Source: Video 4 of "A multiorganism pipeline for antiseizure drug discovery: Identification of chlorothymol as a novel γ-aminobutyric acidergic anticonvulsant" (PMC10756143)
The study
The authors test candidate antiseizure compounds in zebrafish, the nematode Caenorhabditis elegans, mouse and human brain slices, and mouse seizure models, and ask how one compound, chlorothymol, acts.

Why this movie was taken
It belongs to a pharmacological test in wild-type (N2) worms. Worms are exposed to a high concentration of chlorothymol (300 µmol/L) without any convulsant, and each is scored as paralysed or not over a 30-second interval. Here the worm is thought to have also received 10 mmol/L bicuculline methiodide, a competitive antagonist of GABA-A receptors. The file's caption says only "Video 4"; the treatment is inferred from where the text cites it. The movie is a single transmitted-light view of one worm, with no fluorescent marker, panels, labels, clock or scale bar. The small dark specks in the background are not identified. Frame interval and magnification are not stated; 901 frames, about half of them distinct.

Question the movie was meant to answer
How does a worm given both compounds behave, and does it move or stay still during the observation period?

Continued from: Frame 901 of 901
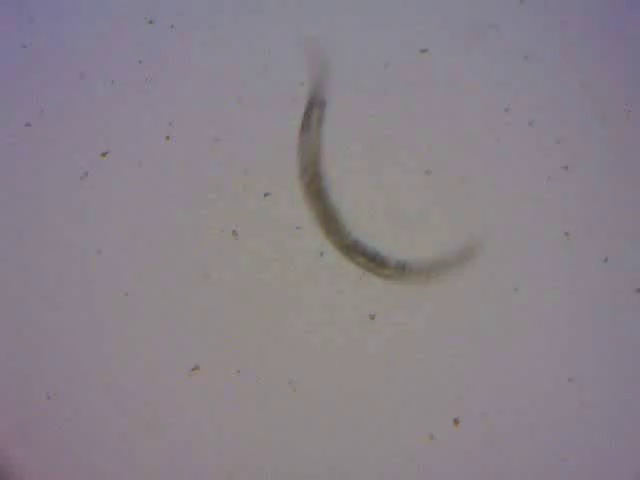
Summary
*C. elegans* swims because cholinergic motor neurons contract body-wall muscle on one side while GABAergic D-type neurons help relax the other. The bend travels along the body and pushes the worm through fluid. This worm kept that alternation going throughout. If the 901 frames span 30 seconds (assumed), it began at about 1.6-1.7 cycles per second (18-frame cycles) and gained roughly 0.15 body lengths per cycle. From about frame 122 to 217 (4-7 s) it made three ever deeper bends to one side, the last a closed loop, at about 30 and then 38 frames per cycle and almost without travelling. It then swam off on a new course at 18-20 frames per cycle until about frame 440 (15 s). Cycles lengthened to 22-27 frames by frame 577 (19 s), and between frames 577 and 705 (19-23.5 s) it made three loops and a near-closed C, again all to one side, at 30-43 frames per cycle. It then turned back to regular swimming at 17-23 frames, before deeper strokes of 24-29 frames near the end. Every bend passed from the same, probably head, end rearward, so muscle was still excited and released in sequence.

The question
The worm moves; it is not paralysed. The movie answers this clearly for this one animal: about 40 full bending cycles follow one another without a still period, and every loop reopens.

The pharmacological question is answered only partly. The paper's other three single-worm movies, whose treatments are not labelled, show far less movement: one worm hardly moves over a recording of the same length, one shifts slowly and one bends slowly. Vigorous swimming therefore stands out, and it is what bicuculline opposing chlorothymol would predict, but a worm unaffected by chlorothymol, or poorly exposed to it, would look the same. The mechanism is also open: the related compound thymol reduces the responses of both the levamisole-sensitive acetylcholine receptor and the UNC-49 receptor in worm muscle (PMC6901230). The treatment here is itself inferred. Chlorothymol-only, bicuculline-only and vehicle worms, scored blind in numbers, are needed.

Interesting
1. The beat slowed before the second turning bout, from 18-frame to 22-27-frame cycles, while progress per cycle held or rose; it then quickened again after the loops. This suggests a change of rhythm more than weak muscle; a behavioural shift, residual drug effect or fatigue could explain it. Slowing and recovery: sure; cause: unsure. Track beat rate across doses and in *unc-49* mutants.

2. Deep turns came in bouts, and travel nearly stopped during them. They resemble omega turns, which need strong one-sided contraction and timely release; in other work, reduced GABA release onto ventral muscle helps close them (PMC3614513). Steering is likely; bicuculline weakening inhibition on one side is speculative. Compare turn rates with controls, and image calcium in GABAergic neurons and muscle.

3. All bends beyond about 210 degrees curled to the same side, provided the worm did not roll over unseen. During the bouts these bends lasted 18-32 frames and the opposite ones about 10-16. If they are omega turns, that side is probably ventral, but it cannot be seen directly. Asymmetry: fairly sure; side: low confidence. Film with a head or vulval marker and measure dwell on each side.

